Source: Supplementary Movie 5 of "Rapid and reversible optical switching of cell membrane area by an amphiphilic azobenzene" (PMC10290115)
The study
The authors made a water-soluble, amphiphilic azobenzene, Azo-SO3H, which UV light (365 nm) converts from its E- to its Z-isomer and visible blue light (about 465-490 nm) converts back. They add it to red blood cells and to cultured adherent cells and test whether illumination affects the plasma membrane and cell shape.

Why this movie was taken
It is part of the test beyond red blood cells, in three cell lines. It shows living murine C2C12 myoblasts adherent to a glass-bottom dish, filmed in brightfield with no fluorescent marker; grey levels are transmitted-light contrast only. Azo-SO3H was used at 0.5 mM in these experiments and filming began directly after its addition. UV and visible illumination are alternated; the first frame is labelled "initial". Single panel, scale bar 10 µm. The frame interval and total duration are not stated, and no clock is visible in the frames supplied.

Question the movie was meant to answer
Does alternating UV and visible light in the presence of Azo-SO3H alter the shape or membrane position of adherent myoblasts, and if so, where in the cell?

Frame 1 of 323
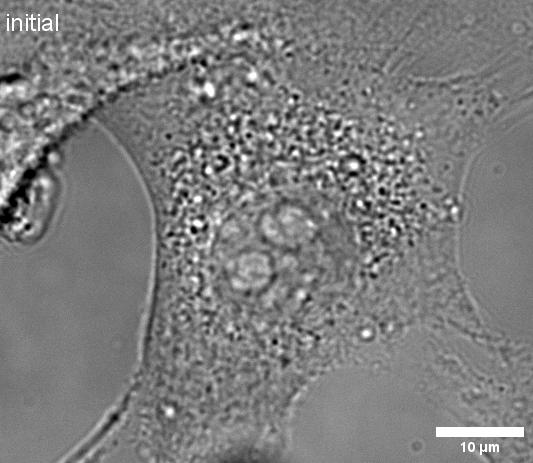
This C2C12 myoblast is well spread and flattened, held to the glass and in contact with neighbouring cells. Its nucleus carries two large, rounded nucleoli and is surrounded by a dense collar of refractile granules, probably mitochondria, lysosomes and lipid droplets, that thins toward the lamella. The free borders beside the cell-free gaps curve smoothly inward. In other adherent cells such concave arcs hang between adhesion sites, their curvature set by cortical actomyosin contraction and membrane tension against edge elasticity; no adhesions or actin are labelled here.

The experiment perturbs the membrane side of that balance. Azo-SO3H, already in the medium, is amphiphilic and probably inserts into the outer leaflet. Switching it from E to Z with UV, and back with visible light, could change its packing or partitioning, and so membrane area, tension or curvature. Thin free edges are a sensible place to look, whereas deeper parts are buttressed by cytoskeleton and substrate.

For now the cell looks intact, with a distinct nucleus and continuous, smooth edges. The neighbour at the left is thicker and already bears a rounded, bleb-like protrusion into the gap, so that shape cannot be credited to the alternating light. This is a baseline with compound present, not an untreated control.

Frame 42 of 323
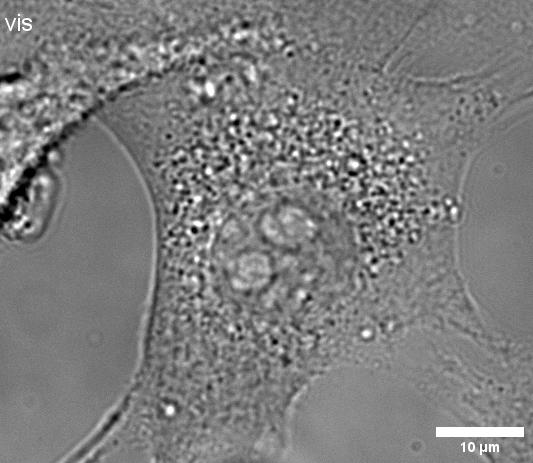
The myoblast draws its margins inward in its first UV exposure, by a distance too small to notice by eye. UV is labelled from frame 13, but nothing moves until frames 25–26, when a faint rise in background probably marks the lamp coming on. Within about two frames the concave border beside the bleb-bearing neighbour retracts by 0.12–0.2 µm and the opposite free border by 0.11–0.15 µm. Granules on both sides of the nucleus, and below it, are carried toward it by roughly 0.1 µm, while the nucleus shifts only about 0.03 µm. Opposite sides converging, with the centre nearly still and equally sharp, means the periphery contracts; stage or focus drift would not do this.

The neighbour's edge and bleb also pull back by about 0.1 µm. Z-isomer formation probably raises the inward pull, through membrane tension or actomyosin contraction. About a third to a half of the retraction beside the neighbour is regained by frame 42, as if cortex and adhesions yield or adapt; the visible label from frame 38 brings no extra recovery yet. Granules otherwise keep jostling, and several line up near the far free border.

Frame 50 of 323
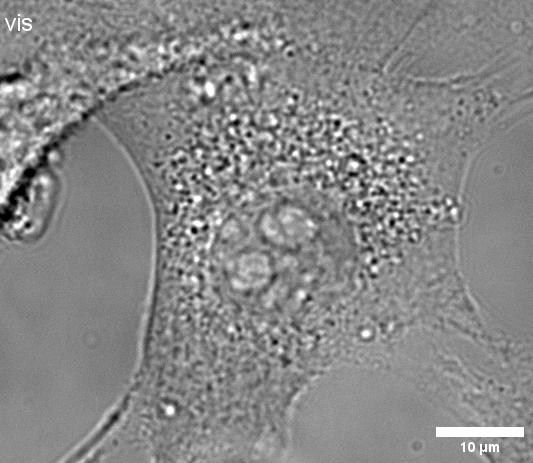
The myoblast lets its margins back out as visible light takes effect. The border beside the bleb-bearing neighbour, still retracted by 0.06–0.14 µm at frame 42, holds there until the field brightens at frames 47–48. By frame 50 it has returned to about 0.01–0.05 µm of its starting place, and the far free border has come back by about 0.08 µm, essentially to where it began. Granules on both sides of the nucleus move outward with the edges by about 0.03 µm, and the neighbour's edge follows.

This is the reverse of the UV response and starts only when visible light arrives. The retracted state had survived several dim frames beforehand, so the change fits return of Azo-SO3H to its E form better than passive recoil at UV switch-off. The nucleus and nucleoli hardly move, so the response belongs to the thin periphery. Collar granules also continue their random, confined jostling, probably motor activity and thermal motion in a crowded cytoplasm.

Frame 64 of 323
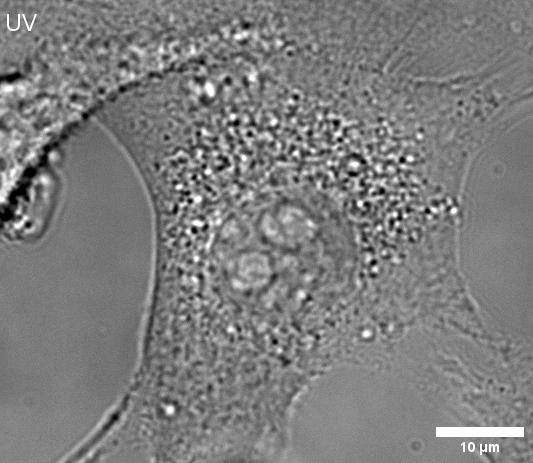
The myoblast keeps its margins in the relaxed, outward position through the visible-light phase. After a last 0.01–0.02 µm of outward settling, both free borders are steady to within about 0.02 µm, so E-form Azo-SO3H and the cortex seem to reach a stable balance. UV is labelled from frame 63, and at frame 64 the field darkens as the visible lamp goes off, yet no edge moves. The relaxed state therefore does not depend on visible light staying on, as expected if the E-isomer persists; an optical or heating effect of the lamp should have vanished with it.

The nucleus, nucleoli and the neighbour's bleb-like protrusion also hold position. Granules around the nucleus change more between frames 63 and 64 than between other neighbouring frames, without any common direction. A short pause in recording at the switch probably explains this, so it need not be a reaction of the cell.

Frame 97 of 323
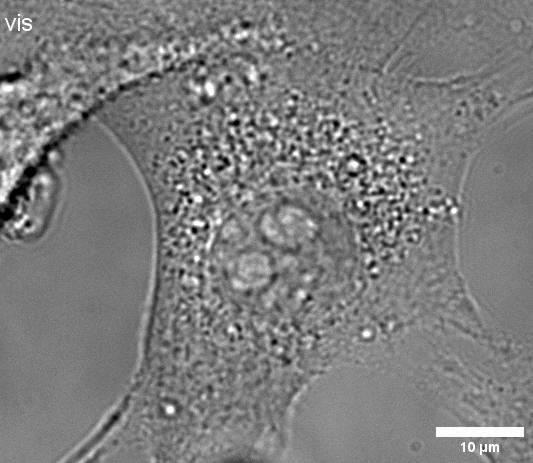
The myoblast retracts again in the second UV phase. Both free borders stay relaxed for the first frames labelled UV, then move toward the nucleus at frames 75–76, together with a faint rise in background that probably marks the UV lamp. The border beside the neighbour moves in by 0.07–0.1 µm and the far border by about 0.1 µm; peripheral granules converge by about 0.04 µm and the nucleus by about 0.01 µm. The neighbour's edge retracts by about 0.06 µm, so the response is not private to one cell.

This second step is smaller than the first, which could mean that some cortical slack or adhesion had already given way. The border beside the neighbour then holds, even after the label changes to visible at frame 88, because the field has not yet brightened. The far border creeps back by about half, probably local viscoelastic relaxation or cortical adaptation.

Retraction on opposite sides argues for a higher inward pull, from membrane tension or myosin; neither is labelled here. The cell shows no swelling or gross UV damage.

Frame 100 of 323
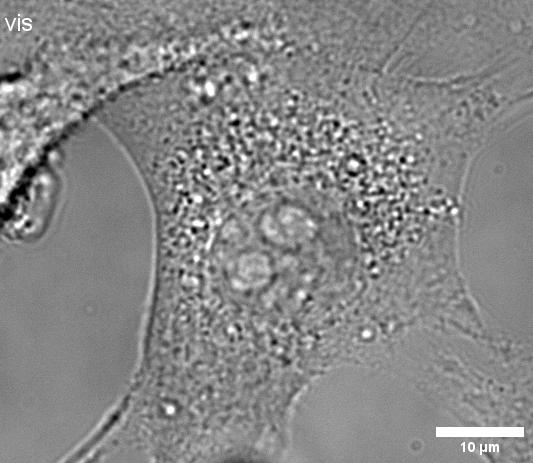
The myoblast begins to release its margins as the field brightens with visible light. Over these three frames the border beside the neighbour moves outward by 0.04–0.07 µm and the far free border by about 0.07 µm, undoing most of the second UV retraction. The neighbour's edge eases outward too, by about 0.03 µm. Nothing had relaxed on the neighbour-facing border while visible light was only labelled, so recovery follows the light itself, as expected if Z-form Azo-SO3H returns to E and the inward pull falls.

The reversal is quick on both sides and does not move the nucleus appreciably, which fits a peripheral membrane and cortex responding together. Small granules beside the nucleus shift only slightly against one another, while the largest refractile granule stays put, so most of the cytoplasm remains confined.

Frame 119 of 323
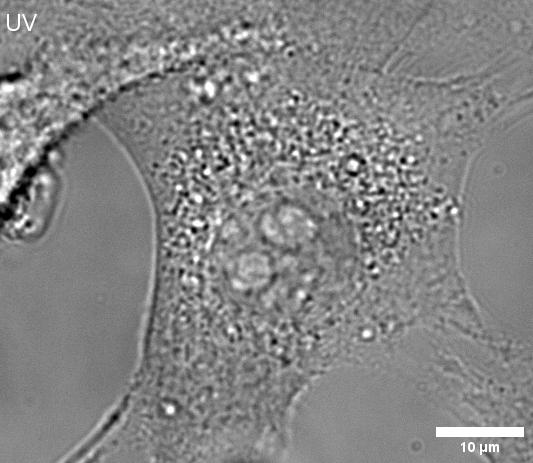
The myoblast completes its outward relaxation and then rests. Both free borders move out by only another 0.01–0.03 µm after frame 100 and stay level to the end of this interval, so E-form Azo-SO3H again leaves the margin in a stable relaxed position. UV is labelled from frame 113, but the field remains bright and only starts to dim at frame 119; the lack of retraction so far therefore does not show that the cell has stopped responding.

The border beside the neighbour rests slightly further in than at the start, by about 0.03–0.07 µm, while the far border lies slightly further out. That is a small shift of the whole outline in one direction, perhaps a little drift or slow cell movement, and not progressive contraction.

Inside, small granules keep shuffling. In the short row leading to the far free border the inner granules have rearranged while the outermost stays at the edge, perhaps held by cortex or adhesion-linked cytoskeleton.

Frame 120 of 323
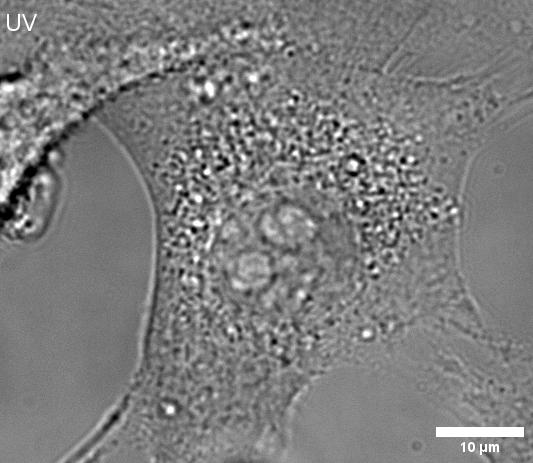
The myoblast does not visibly change shape over this single frame, although the field dims sharply as the visible lamp finishes switching off. Its free borders on both sides of the nucleus stay within about 0.01 µm, and the nucleus, nucleoli and the neighbour's bleb-like protrusion hold too. The relaxed margin again outlasts the light that produced it, as expected for a stable E-isomer. UV is labelled, but with no sign yet that the UV lamp is acting, this frame is best taken as the dark starting point for the next exposure.

The small changes in granule contrast and in the faint texture of the lower lamella are ordinary frame-to-frame variation.

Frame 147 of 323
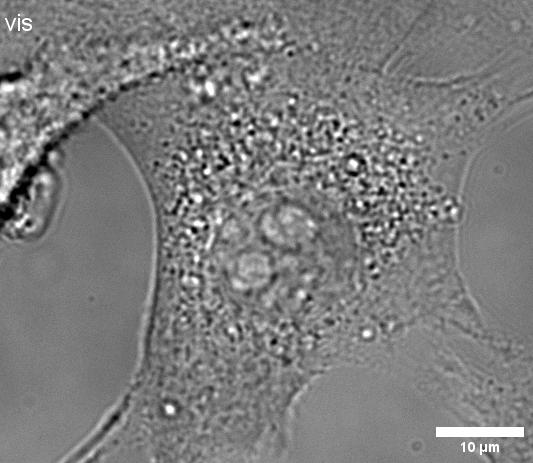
The myoblast retracts for a third time. At frames 125–127, with a faint background rise that probably marks UV coming on, the border beside the neighbour moves in by about 0.07–0.08 µm and the far free border by about 0.09 µm. Granules on both sides converge by about 0.03 µm, the nucleus by about 0.01 µm, and the edge of the lower lamella retracts by only about 0.02 µm. The response is thus strongest at the concave borders flanking the nucleus and weak along the thin lower sheet, perhaps because adhesions hold that sheet closer to its edge or because less force reaches it.

The neighbour-facing border keeps its retracted position to the end of this interval, although visible light is labelled from frame 138; the field has not yet brightened. Retraction therefore outlasts the label change, as expected if Z-isomer remains until visible light actually removes it. The far border slips back slightly.

Collar granules keep rearranging locally, and those at the far free border cluster close to the edge without pushing it outward.

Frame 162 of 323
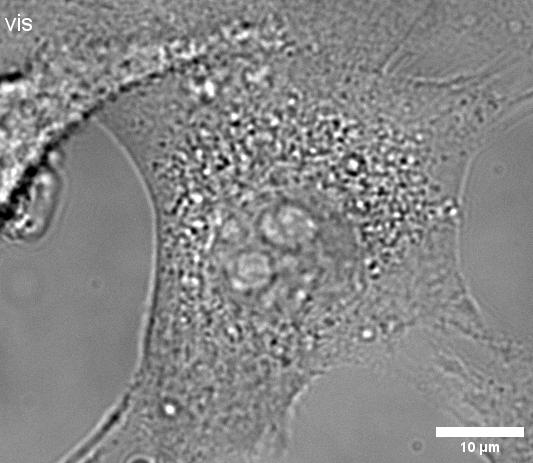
The myoblast releases its margins once visible light reaches it. As the field brightens at frames 148–150, the border beside the neighbour moves out by 0.05–0.06 µm and the far free border by about 0.08 µm, within roughly four frames; both then stay level. Peripheral granules move outward by 0.02–0.03 µm with the edges, and the lower lamella's edge by about 0.02 µm. Three inward steps under UV have now each been followed by an outward one under visible light, which makes chance movement or drift an unlikely cause and ties the shape change to the switching cycle.

Beyond this shared motion, granules keep jostling within the collar, and those clustered at the far free border shift slightly against each other while the outermost stays beside the edge. The nucleus and nucleoli keep their outlines, so the cytoplasm looks active and intact after three exposures.

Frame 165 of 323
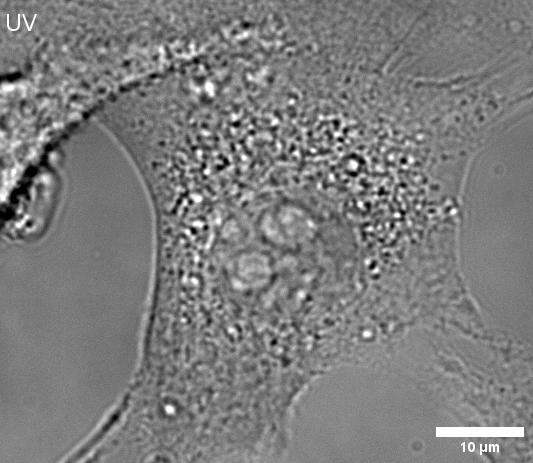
The myoblast keeps its margins relaxed as the visible lamp goes off and the label changes to UV. Neither free border moves by more than about 0.01 µm across the switch, and the nucleus, nucleoli and the neighbour's bleb-like protrusion hold too. Earlier inward steps began roughly a dozen frames after the UV label, when the background rose faintly, so this looks like the dark lead-in to the exposure and says little about its effect.

Granules shift slightly more between frames 162 and 163 than usual, with no common direction; a brief recording pause at the switch would explain it. A round, ringed body at the lower edge of view is displaced by about 2 µm in the same step and loses contrast. Its out-of-focus rings suggest a particle or shed vesicle floating above the cell, and the pause could account for the apparent jump, so it should not be tied to UV.

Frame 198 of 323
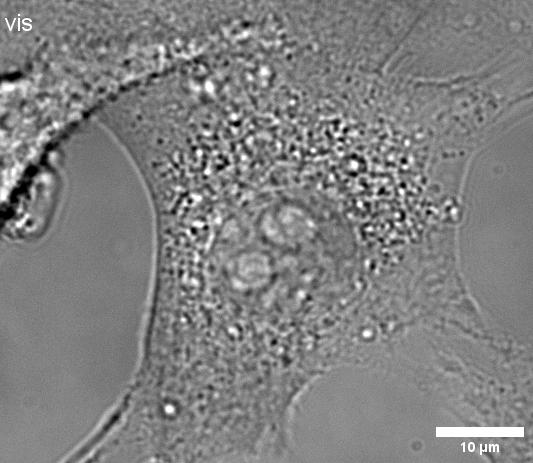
The myoblast retracts for a fourth time. At frames 175–176, with the faint background rise that accompanies each response, the border beside the neighbour moves in by about 0.06–0.09 µm and the far free border by about 0.09 µm; granules on both sides converge by about 0.03 µm and the neighbour's edge pulls back by about 0.04 µm. The steps are now similar from cycle to cycle, so after the larger first contraction the system behaves like a repeatable switch.

Both borders stay largely retracted after visible light is labelled at frame 188. The field starts to brighten only at about frame 196, and by frame 198 the edges have hardly begun to move back. Retraction persisting while the lamps appear dark fits a Z-isomer that does not revert quickly by itself.

Near the contact with the thicker neighbour, an irregular refractile structure resolves into separate bright granules between frames 185 and 190. Vesicles or lipid droplets probably regrouped or came into focus. Granules elsewhere also jump slightly at frame 189, perhaps a recording pause, so this local event cannot be tied to the lamp.

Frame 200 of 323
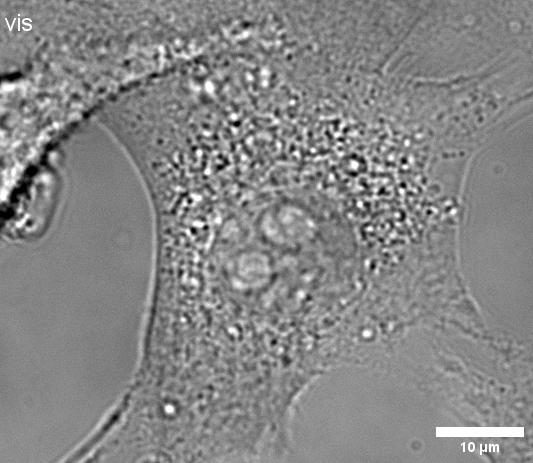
The myoblast moves its margins outward over these three frames as the field brightens with visible light. The border beside the neighbour advances by 0.03–0.04 µm and the far free border by 0.04–0.05 µm, while the nucleus stays put. Return of Azo-SO3H toward its E form thus again goes with release of the inward pull, and the recovery follows the gradual brightening of the field, not the earlier change of label.

The granule group near the contact with the thicker neighbour is still rearranging. Its bright granules look more separate in the last frame, while the neighbouring bright granule stays put. Small vesicles or droplets are probably shifting against one another or through focus; a few tenths of a micrometre of local regrouping is larger than the shared outward motion and has its own, probably ordinary, cause.

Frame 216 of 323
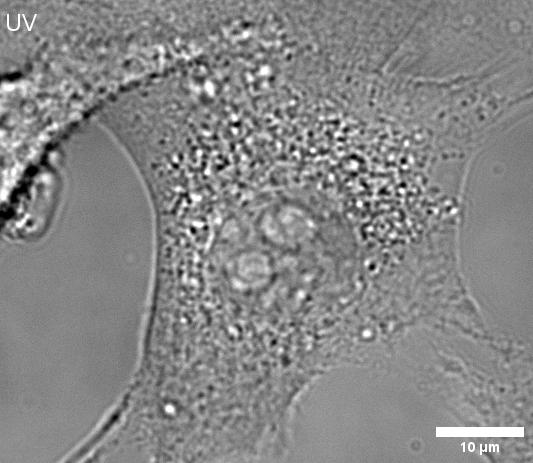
The myoblast finishes relaxing and then holds. Both free borders move out by a further 0.01–0.02 µm after frame 200 and are level for the rest of the interval, returning to nearly the same resting positions as in the previous visible phase. UV is labelled from frame 211, but the field stays at its visible-light brightness to the end, so visible light is probably still on and the absence of retraction is expected.

Small granules keep regrouping locally. Near the contact with the thicker neighbour, the separated bright granules give way to one dominant granule with dimmer companions. In the collar, small granules form a faint ring-like arrangement beside the row reaching the far free border. The largest refractile granule stays put, consistent with a crowded, still-active cytoplasm that confines larger organelles more strongly.

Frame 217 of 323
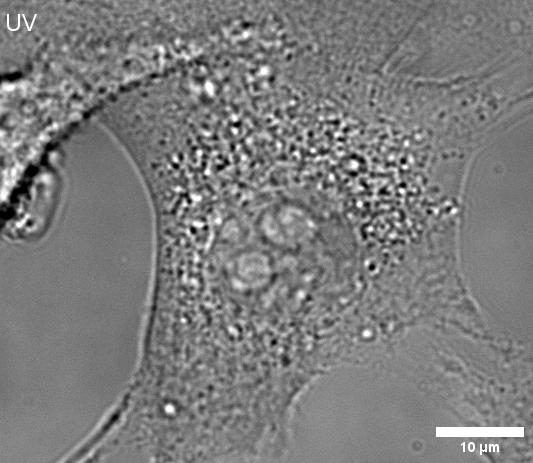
The myoblast does not change shape over this single frame, in which the field darkens as the visible lamp goes off. Its free borders stay within about 0.01 µm, and the nucleus, nucleoli and the neighbour's bleb-like protrusion hold. The relaxed margin again persists without the light that produced it, so it behaves like a stored molecular state. UV is labelled, but the faint brightening that accompanied each earlier retraction has not appeared.

The granules in the perinuclear collar can be matched almost one to one between the frames, with only slight contrast changes. Their larger rearrangements therefore build up over many frames, as expected if crowding and cytoskeleton cage them. By comparison, a faint speck in the cell-free gap shifts by about 0.7 µm, probably debris diffusing freely in the medium.

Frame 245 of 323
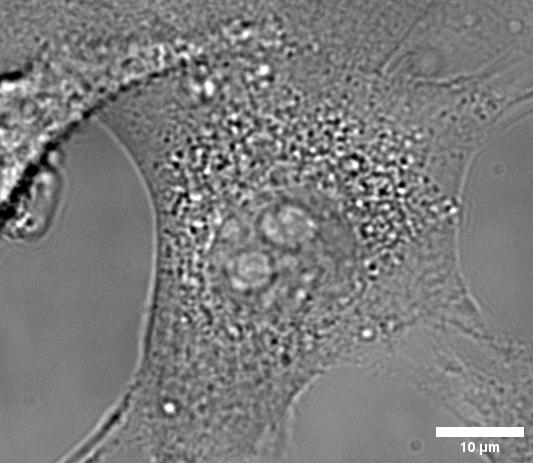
The myoblast retracts for a fifth time. At frames 223–224, with a faint background rise that probably marks UV, the border beside the neighbour moves in by about 0.06–0.08 µm and the far free border by about 0.09 µm. Peripheral granules on both sides converge by 0.02–0.03 µm and the nucleus by about 0.01 µm. Five similar steps mean that the membrane and cortex keep their ability to respond, with no sign of cumulative loss of adhesion.

The neighbour-facing border stays retracted to the end of this interval, after the label has disappeared at frame 236 and while the field is still dark. The far border slips back by about a quarter, and the neighbour's edge, which moves in by about 0.04 µm, gives up most of its step. Relaxation therefore differs from edge to edge, perhaps with local adhesion and cortical stiffness.

Granules also reorganise between the collar and the far free border, where small ones come to form a slanting file toward the edge. This probably reflects short-range transport and crowding, and the outermost granule remains at the border.

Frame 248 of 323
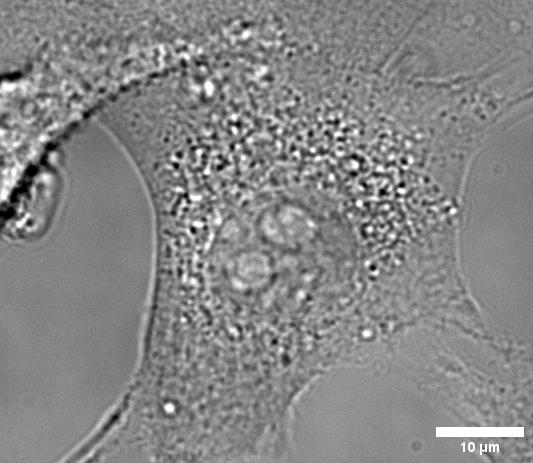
The myoblast releases its margins as the field brightens with visible light, now without any label. The border beside the neighbour moves out by 0.03–0.07 µm over these three frames and the far free border by about 0.04 µm; the nucleus hardly moves. This is the fifth outward step and again coincides with the brightening, so conversion of Azo-SO3H back to E probably lowers the inward pull each time.

Near the contact with the thicker neighbour, the dominant bright granule dims and becomes a less regular patch by the end of the interval. The bright granule beside it keeps its contrast, which argues against a general focus shift. One vesicle or lipid droplet probably tilted, moved slightly in depth or separated from a companion. This group has rearranged in both edge states, so ordinary organelle motility is the likelier cause.

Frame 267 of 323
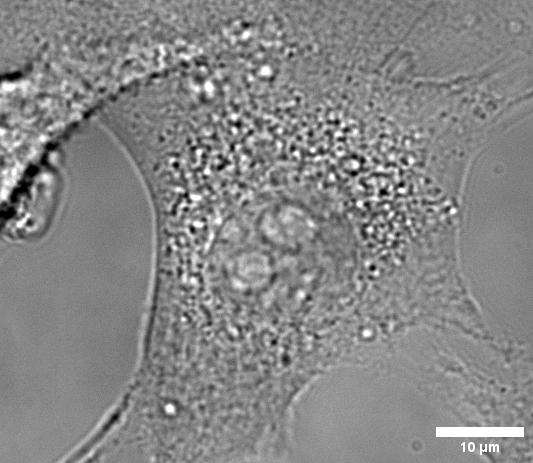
The myoblast keeps its margins relaxed through this bright, visible-light stretch. After a last 0.01–0.02 µm of outward settling at the far border, both free borders are steady to about 0.01–0.02 µm. The field stays bright to the last frame, so no new UV exposure has begun. The stable resting position again suggests that E-form Azo-SO3H leaves cortex, membrane tension and adhesion in balance.

The neighbour's edge creeps slowly outward by about 0.01–0.02 µm, slower than any light response, probably ordinary drift or spreading of that cell.

Near the contact with the thicker neighbour, the granule that had become an irregular patch is compact and bright again within about six frames and stays so. This quick recovery favours a brief tilt or focus change over lasting separation from a companion.

Over the thin sheet beyond the collar, a faint round body settles across fine, fixed lines and becomes clearer by the end. It is probably a particle or shed vesicle sinking toward the cell surface, not a fold of the membrane.

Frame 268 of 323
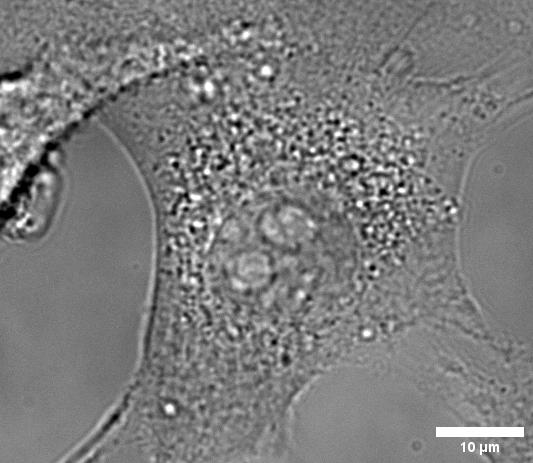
The myoblast does not visibly change shape over this single frame, in which the field darkens as the visible lamp goes off. Its concave free borders stay within about 0.01 µm, as do the nucleus, nucleoli and the neighbour's bleb-like protrusion. As at earlier switch-offs, the relaxed margin does not depend on continuing visible light, which fits a persistent E-isomer. There is no label and no faint brightening to suggest UV.

The round body over the thin sheet beyond the collar keeps its place, with the fine lines beneath showing through it as stripes. Granules in the collar can be matched almost one to one, and the granule near the thicker neighbour stays bright, consistent with organelles caged in crowded cytoplasm.

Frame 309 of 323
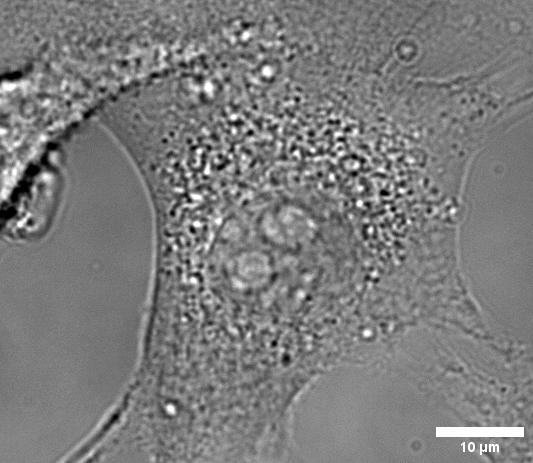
The myoblast keeps its margins in the relaxed position throughout this long, unlit stretch. Neither free border makes the abrupt inward step that accompanied each earlier UV exposure, and slow creep stays within about 0.02 µm. The field also lacks the faint brightening that went with those steps, and no label is shown, so a sixth UV exposure probably never took place. The steady margin serves as a useful within-cell control: without UV, some forty frames pass with no retraction, which strengthens the link between the earlier steps and light.

The neighbour's edge continues its slow outward creep by about 0.03 µm.

Over the thin sheet beyond the collar, the round body sharpens into a ring and wanders back and forth by 1–3 µm above fine, fixed lines. Its erratic path suggests a particle or shed vesicle diffusing above the cell, although a loosely held vesicle is possible.

Collar granules stay caged by comparison. The slanting file gradually loosens and a ring-like vesicle becomes visible nearby, while the outermost granule remains at the border, consistent with continuing short-range transport.

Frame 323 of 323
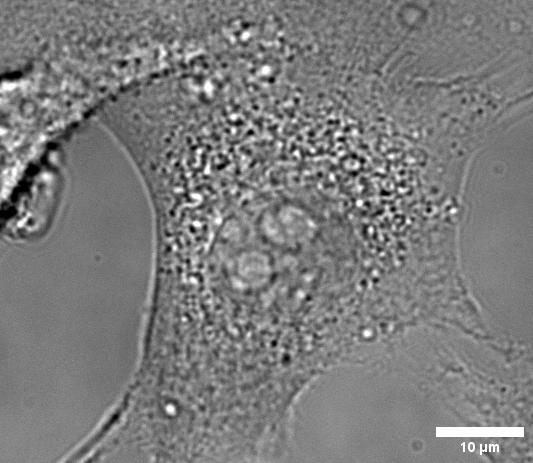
The myoblast ends the movie with relaxed margins and an outline within about 0.15 µm of where it began. The border beside the neighbour lies about 0.06–0.14 µm further in and the far border about 0.05–0.1 µm further out, so the outline has shifted slightly in one direction without shrinking. Repeated cycling has left no large lasting retraction. No light change or abrupt edge step occurs in these last frames.

The round body over the thin sheet stays nearly still, then appears about 3 µm away and out of focus at frame 316, back in its old place at frame 317, and away again from frame 318. Granules near the far free border make the same switch between two arrangements. Two unrelated structures cannot plausibly jump and return together, so these frames are probably out of order around a pause in recording. The displacement itself supports a loose particle or shed vesicle above the cell, and neither change should be credited to the photoswitch.

